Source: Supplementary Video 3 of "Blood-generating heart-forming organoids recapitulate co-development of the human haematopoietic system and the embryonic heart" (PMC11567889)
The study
The authors modify their earlier heart-forming organoid protocol. Aggregates of human pluripotent stem cells are embedded in Matrigel, differentiated by switching WNT signalling on (CHIR99021) and then off (IWP2), and given added growth factors and cytokines meant to promote endothelial and blood cell formation. Organoids that form well have three concentric regions when seen from the front: inner core, myocardial layer and outer layer. These regions are not labelled in the frames.

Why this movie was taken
It is part of the functional check of the heart tissue. One whole organoid made with the modified protocol (apparently from the hES3 NKX2.5-eGFP line; the caption does not say) was loaded with Rhod-4, a fluorescent dye that brightens when calcium rises. Single greyscale panel, dim signal, widefield microscope. No drug treatment is mentioned. Scale bar 500 µm. Frame interval, duration and organoid age are not stated for this movie.

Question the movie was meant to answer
Does the calcium signal or the tissue change over time, and if so, where and in what spatial pattern?

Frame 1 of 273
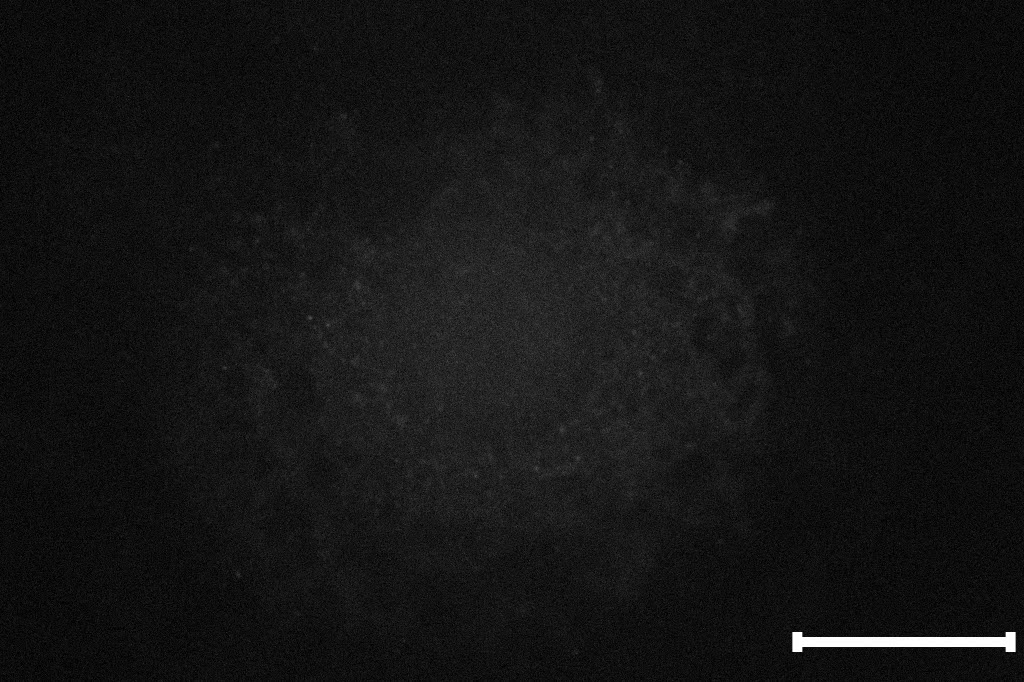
The organoid is a millimetre-scale piece of human tissue in which cardiomyocytes should form a myocardial layer around an inner core, with an outer layer outside; endothelial and blood-forming cells are expected too, but Rhod-4 loads any cell type and cannot tell them apart. In cardiomyocytes generally, an action potential opens L-type calcium channels, the entering calcium triggers release from the sarcoplasmic reticulum through ryanodine receptors, and calcium bound to troponin lets the myofilaments shorten. SERCA and the sodium-calcium exchanger then clear it. Gap junctions pass the depolarisation between cells, so a coupled myocardium should brighten almost together or as a travelling wave, whereas uncoupled cells would flicker independently. With no drug mentioned, any rhythm would have to come from the tissue's own pacemaking cells.

Here cytosolic calcium is not uniform: Rhod-4 already stands out in the meshwork along one edge, while the opposite side is dim. That asymmetry fits a calcium rise under way on one side, though a single frame cannot tell a rise from a fall or from uneven dye loading. The centre gives a smooth haze, probably out-of-focus light from thick tissue, while the surrounding tissue is patchy, with darker gaps on both sides that may be cavities. Scattered bright specks are probably cells with high resting calcium, dying cells or compartmentalised dye.

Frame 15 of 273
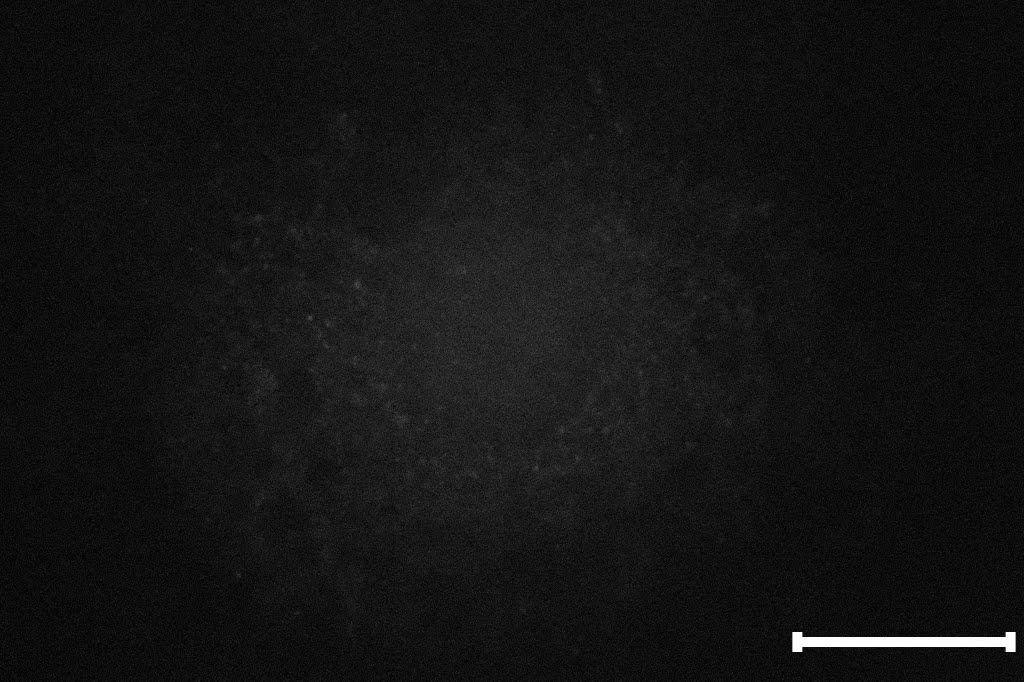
The organoid fired one calcium transient that crossed the tissue around its centre and made it contract. Cells along one rim led: Rhod-4 was strongest there at frames 2 to 3, when much of the peripheral meshwork, including the walls around dark gaps, had brightened. By frame 6 that rim was fading while the opposite side had just passed its peak, and by frame 15 both were dim.

The ordered lag fits depolarisation passing between coupled cardiomyocytes, probably from a spontaneous pacemaking site on or beyond the leading rim. The rise took a few frames and the decay longer, as expected when fast channel-gated release is followed by slower clearance by SERCA and the exchanger. The meshwork also shifted toward the core by about 3 µm, furthest near frame 4 on the leading rim and frame 5 on the far side, then returned. This matches myofilaments shortening just after calcium reaches troponin. The central haze rose by only a few percent, so the core may not be excitable, and its small rise may be light from active tissue above or below the focal plane. One transient does not establish a rhythm.

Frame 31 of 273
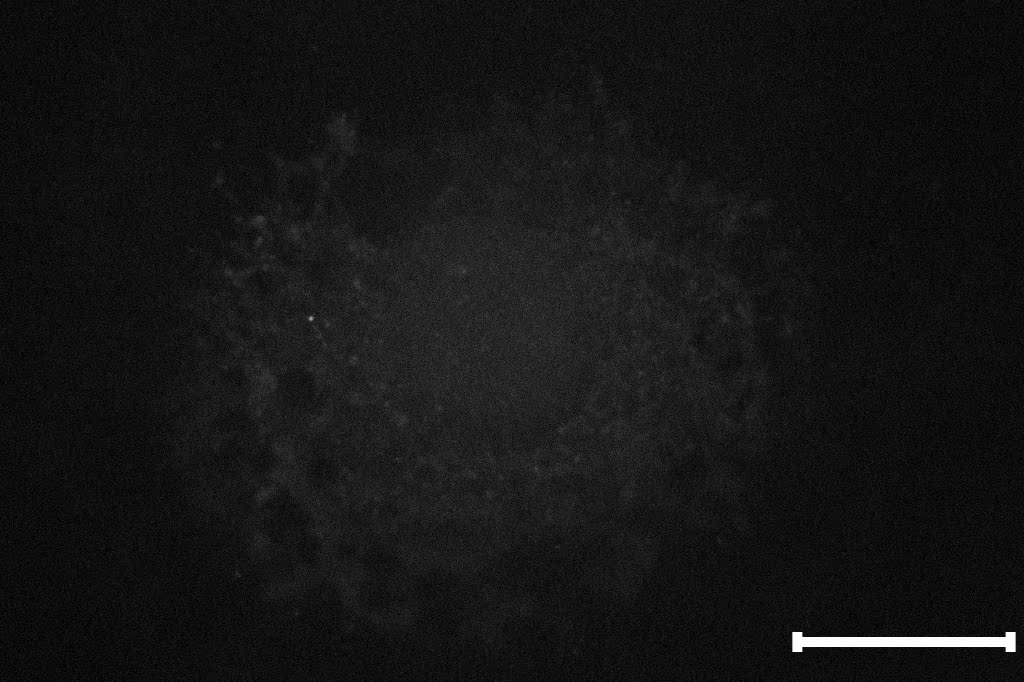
The organoid rested, then fired a second calcium wave in the same order as the first. Rhod-4 stayed low through frame 23, so SERCA and the exchanger had probably restored diastolic calcium. By frame 26 the leading rim had brightened, with much of the tissue flanking the core, while the far side was still dim. Both sides were bright at frame 28. Now the leading rim is fading and the far meshwork remains raised.

A repeated route around the core favours one dominant pacemaking site driving coupled cardiomyocytes over cells firing independently. The two onsets lie about 24 frames apart, suggesting spontaneous rhythm, but one interval cannot show regularity. The tissue contracts with this beat too: the leading rim moved about 3 µm toward the core by frame 28 and the far meshwork a little less by frame 30, each a frame or so after its own calcium peak. Movement that small cannot produce the large brightening, so Rhod-4 is reporting calcium, and excitation and shortening are coupled. The core haze rises only slightly, which out-of-focus light from the active tissue would explain.

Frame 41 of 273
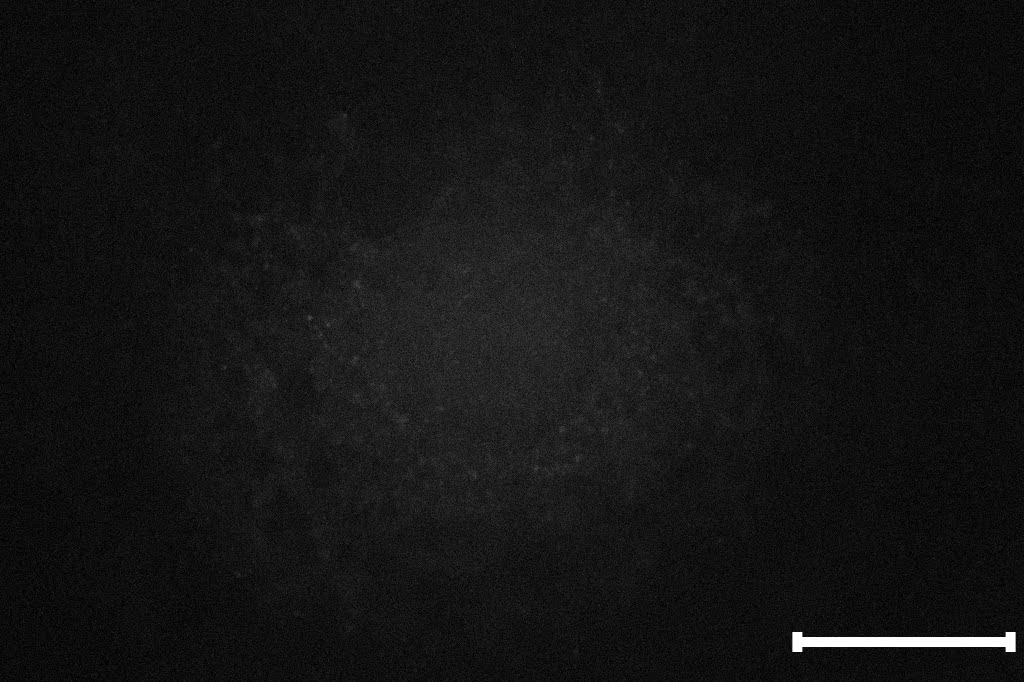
The organoid is relaxing from its second calcium wave, and no new one has started. Clearance finishes last in the far meshwork, which was activated late and was still raised at frame 31. Rhod-4 there falls most by about frame 36, then more slowly to a dim level by frame 41; the leading rim, ahead of it, sheds its last two-fifths over the same frames. This tapering decline fits calcium removal by SERCA and the sodium-calcium exchanger, which slows as cytosolic calcium approaches its diastolic level. The empty field around the organoid keeps its brightness, so a lamp change is unlikely to explain the fall.

The cavities fade from view because their walls dim, not because they close. The far meshwork also slides back outward by about 2 µm, most of it by frame 36, so mechanical relaxation finishes while some calcium signal still lingers. One bright speck beside the core dims with its neighbours, suggesting a live cell sharing the transient; I had grouped such specks as high resting calcium, dying cells or trapped dye. Others persist and may still be those.

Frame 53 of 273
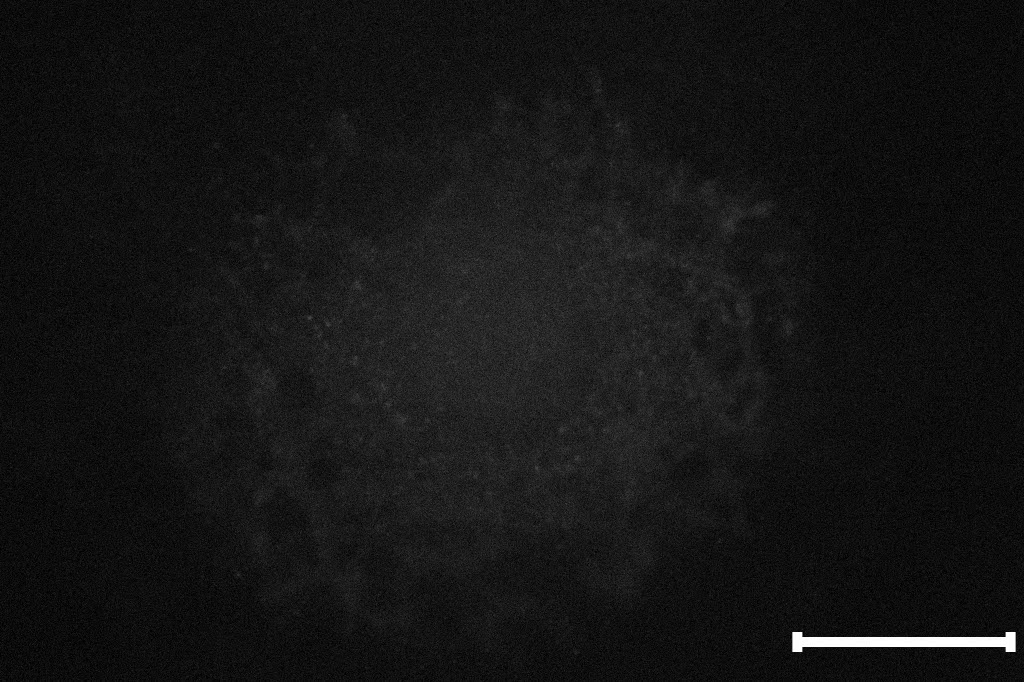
The organoid has started a third spontaneous calcium wave after a quiet diastole. Rhod-4 stays low through about frame 49, the same leading rim begins to brighten at frame 51, and by frame 53 its meshwork is clearly lit around the dark gaps. The rise now reaches around the core, with weaker signal in walls on part of the far side, while the rest of that side has changed little.

Onsets near frames 1, 25 and 51 give two intervals of about 25 frames, so spontaneous pacing is now better supported. One dominant pacemaking site, probably on or beyond the leading rim, would explain the similar intervals and repeated route; its cells probably depolarise slowly during the quiet phase, which Rhod-4 does not report. Spread within a few frames, against a much longer rest, fits gap-junction conduction through coupled cardiomyocytes. The rim's tissue was still during diastole and is only now beginning to shift toward the core, so shortening again trails the calcium rise.

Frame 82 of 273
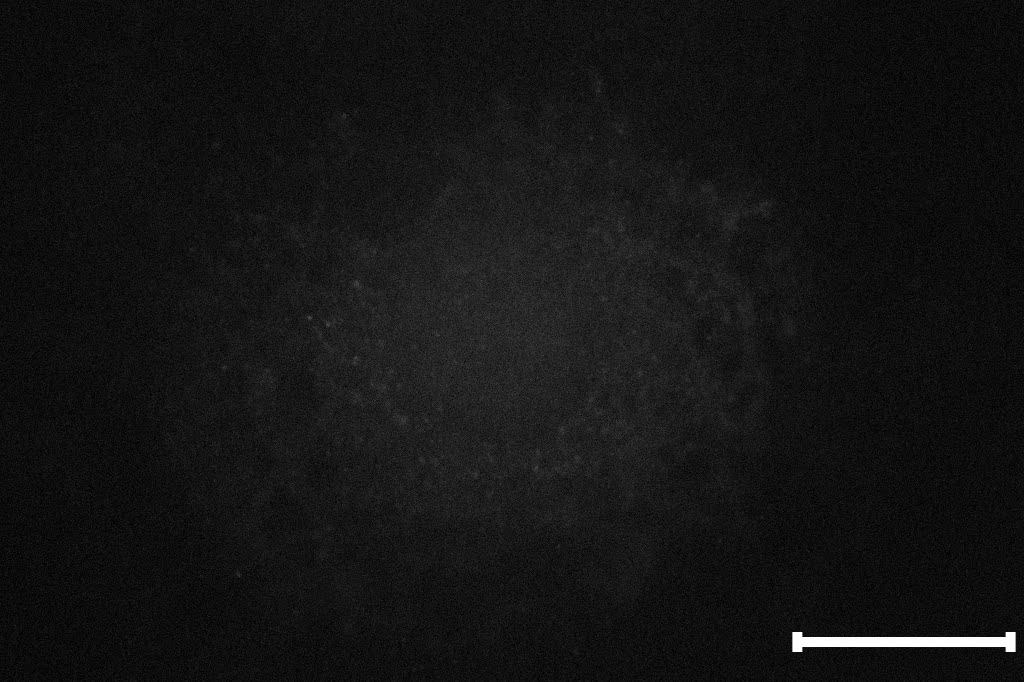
The organoid finished its third calcium wave, rested, and is now starting a fourth from the same leading rim. By frame 58 Rhod-4 had peaked across the far meshwork while the leading rim was already fading, so the far cardiomyocytes were again activated last. The tissue contracted in that order too, moving toward the core by 2 to 3 µm, furthest at about frame 55 on the leading rim and frame 57 on the far side. Calcium then fell over the next ten frames or so, and the tissue stayed dim through frame 80. At frame 82 the walls around the leading-side gaps are brightening again, less than at frame 53, while the far side is still at diastolic level.

This onset, near frame 81, comes about 30 frames after the third, longer than the earlier 25. The pacemaking cells probably took longer to reach threshold, an ordinary beat-to-beat variation; one longer cycle does not show slowing. The unchanged route still favours one dominant site. A bright speck beside the core flared with the far tissue and was brightest at frame 58, probably another live cell sharing the transient. The core haze rose only by a few percent with the beat.

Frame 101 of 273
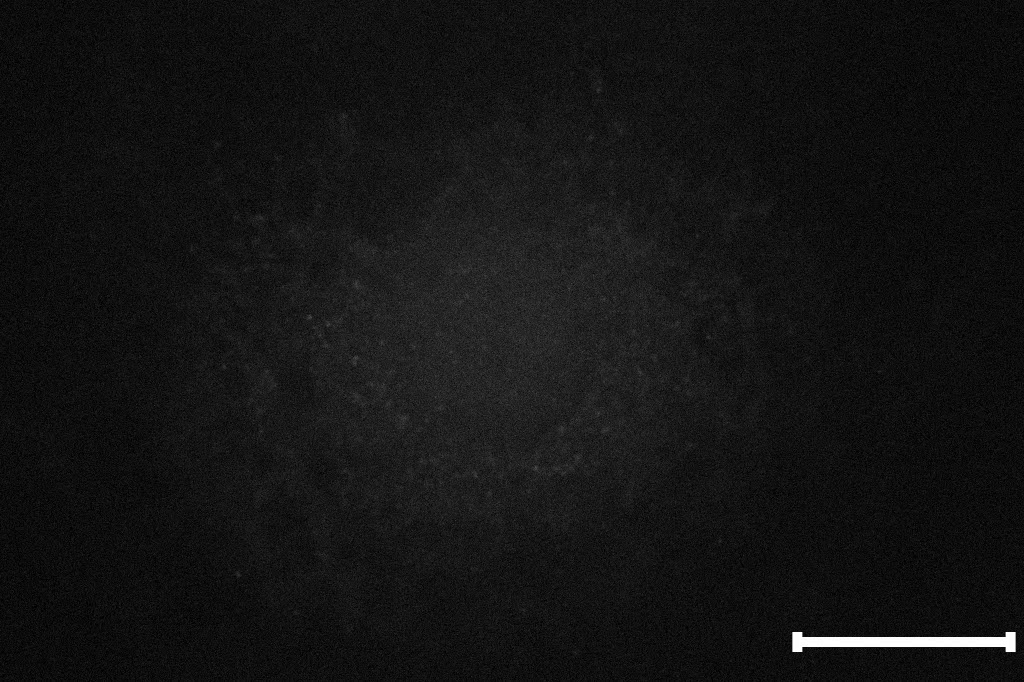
The organoid completed its fourth calcium wave and has returned almost to diastole. Within three frames of the early rise on the leading rim, Rhod-4 was raised in the meshwork right around the core, including the far walls. The longer pause before this beat therefore delayed its start without blocking its spread, which fits a late pacemaker discharge into still well-coupled cardiomyocytes.

By frame 88 the leading side was fading while the far walls stayed bright. Most of the fall came by about frame 95, with a faint remainder on the far side that is nearly gone now. This repeats the earlier order: the tissue activated last also clears last, as SERCA and the exchanger restore low calcium. The tissue contracted toward the core, the rim first at frame 85 and the far side at frame 87, and then relaxed.

The speck beside the core flared again but was brightest at frame 88, when nearby walls were already dimming. It had nearly returned to its resting level by frame 92, before those walls did, so that cell is activated late rather than slow to clear calcium; Rhod-4 cannot identify its type. The core haze rose only slightly with the beat.

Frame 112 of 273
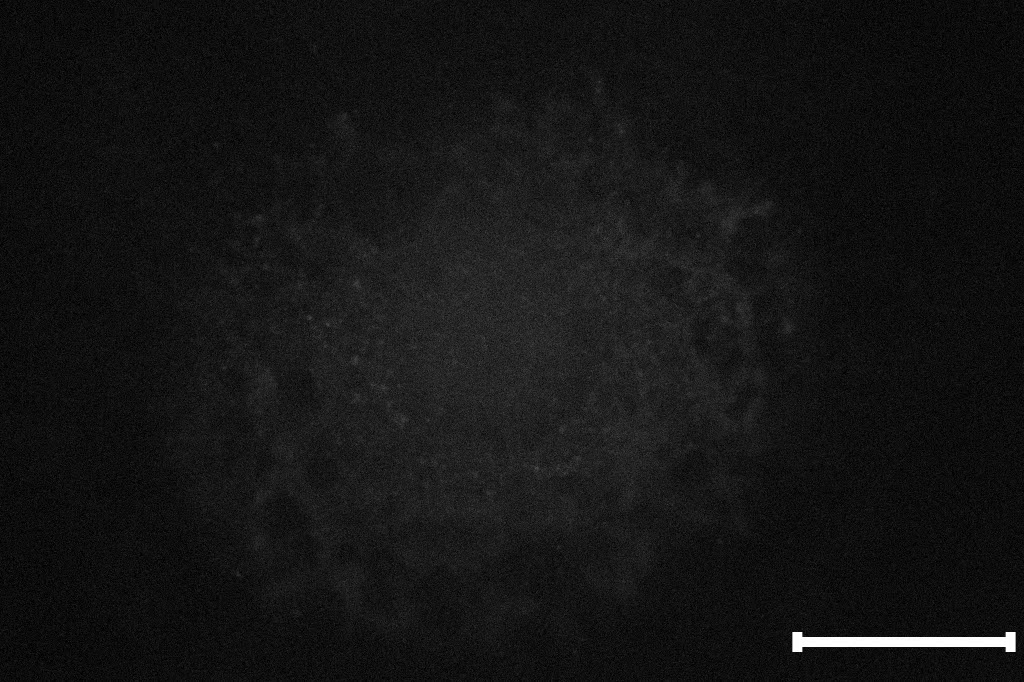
The organoid ended its diastole and is launching a fifth spontaneous calcium wave from the same leading rim. Rhod-4 stayed low through frame 108, rose faintly in that rim at frame 110, and by frame 112 clearly lights the walls around its gaps. Weaker signal already outlines gaps along the periphery and on part of the far side, so depolarisation has probably begun spreading around the core through coupled cardiomyocytes. The rim has just begun to pull toward the core, again after its calcium rise.

This onset comes about 29 frames after the fourth, again longer than the first two intervals of about 25. Two long cycles in a row make a modest slowing more likely than the isolated beat-to-beat variation I favoured at frame 82. The pacemaking cells may be depolarising more slowly, perhaps from cooling or illumination stress, but neither can be tested here. The preserved route argues against a shift to another pacemaking site.

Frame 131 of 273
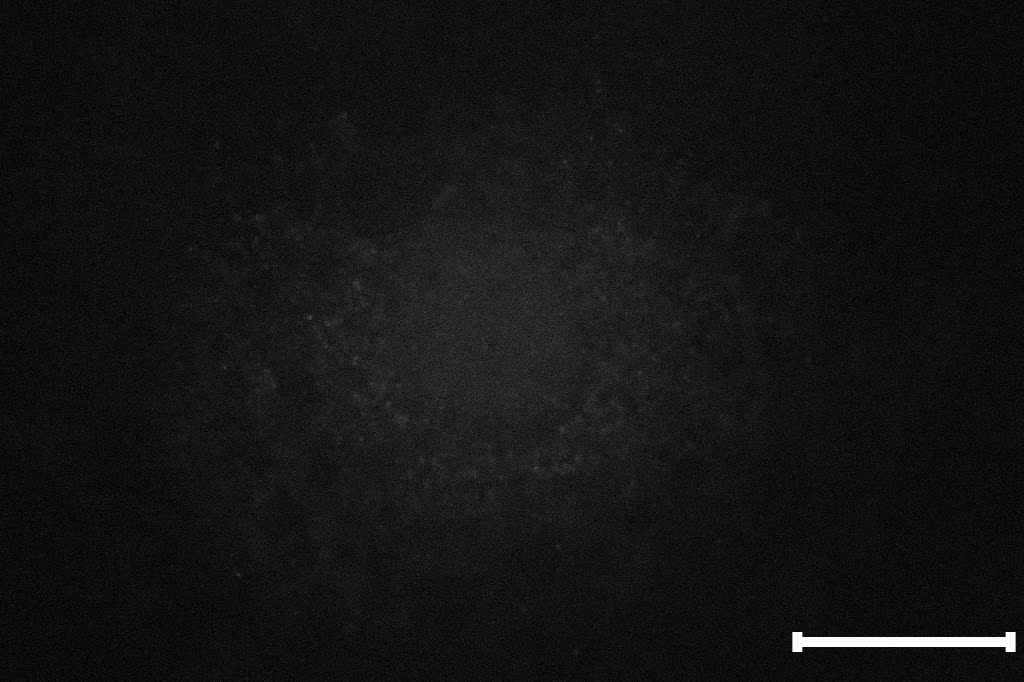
The organoid carried its fifth calcium wave around the core and has returned to diastole, with no sixth beat yet. By frame 115 Rhod-4 was strongest in the far meshwork while the leading rim was starting to fade, so slower pacing still has not changed the route or blocked spread. A small clump projecting from the far periphery on a thin strand also lit at frame 115 and dimmed with its neighbours, suggesting that its cells are excitable and electrically joined to the main network, probably through gap junctions along that strand.

Most of the calcium fell by frame 121 and the remainder tapered through frame 128, again consistent with SERCA and exchanger clearance. The speck beside the core was still bright at frame 118 while surrounding walls dimmed, then dropped to near rest by frame 121, again late and brief. Contraction followed calcium as before: the rim moved about 3 µm toward the core by frame 114 and the far side somewhat less by frame 115. The core haze rose only by a few percent.

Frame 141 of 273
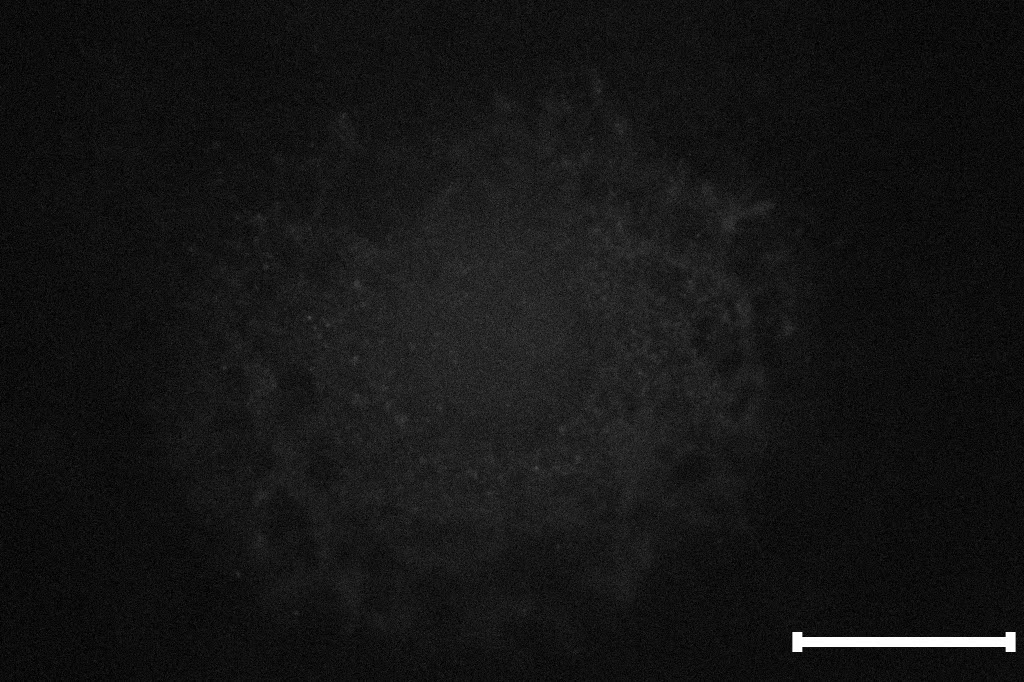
The organoid finished its diastole and is launching a sixth spontaneous calcium wave from the same leading rim. Rhod-4 stayed at its resting level through frame 138. At frame 139 a small projection on the outer edge of that rim brightened slightly, and by frame 141 the walls around the rim's gaps are clearly lit, with weaker signal along the periphery and into the far meshwork. The early rise in the projection hints that the pacemaking site lies near it, though one faint frame cannot place it.

This onset comes about 29 frames after the fifth, and the two cycles before it also average about 29. The rhythm therefore seems to have lengthened once, after the third beat, and then held, so the modest slowing I suggested at frame 112 is not clearly progressive. The pacemaking cells have probably settled at a slightly slower rate, for reasons this movie cannot show. The rim is starting to move toward the core now that its calcium is up; it lay still through diastole.

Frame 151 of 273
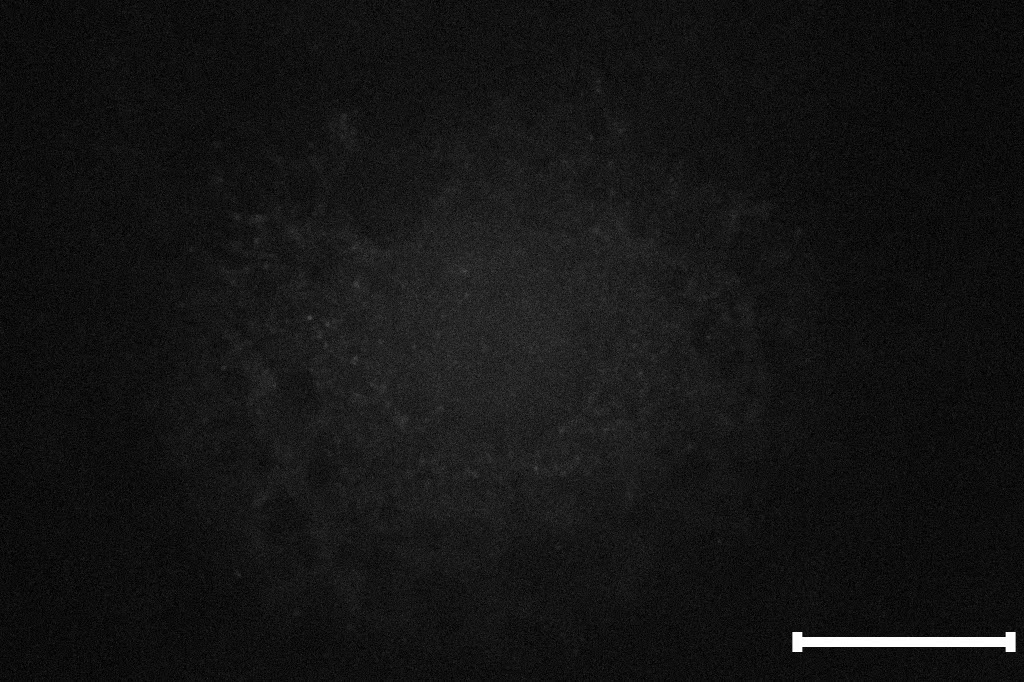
The organoid carried its sixth calcium wave to the far meshwork and is now well into clearance. By frame 143 the far walls had joined the still-bright leading rim, and at frame 144 they stood out more than the rim, which had clearly dimmed by frame 146. The far side thus peaks roughly two or three frames behind the rim, much as in the first beat, so the longer cycle probably reflects slower pacemaker discharge, with no visible loss of gap-junction conduction. About half of the far signal has cleared by frame 149, and roughly a third remains in the far walls now, again fitting SERCA and exchanger removal.

The projecting far clump brightened and faded with its neighbours again, strengthening the case that it is coupled to the network. The speck beside the core was still flaring at frame 146, after nearby walls began to dim, so its lateness is a repeatable property of that cell. The rim was pulled furthest toward the core at frame 143 and the far side at frame 144, and both have relaxed although calcium is still falling. The core haze rose only slightly.

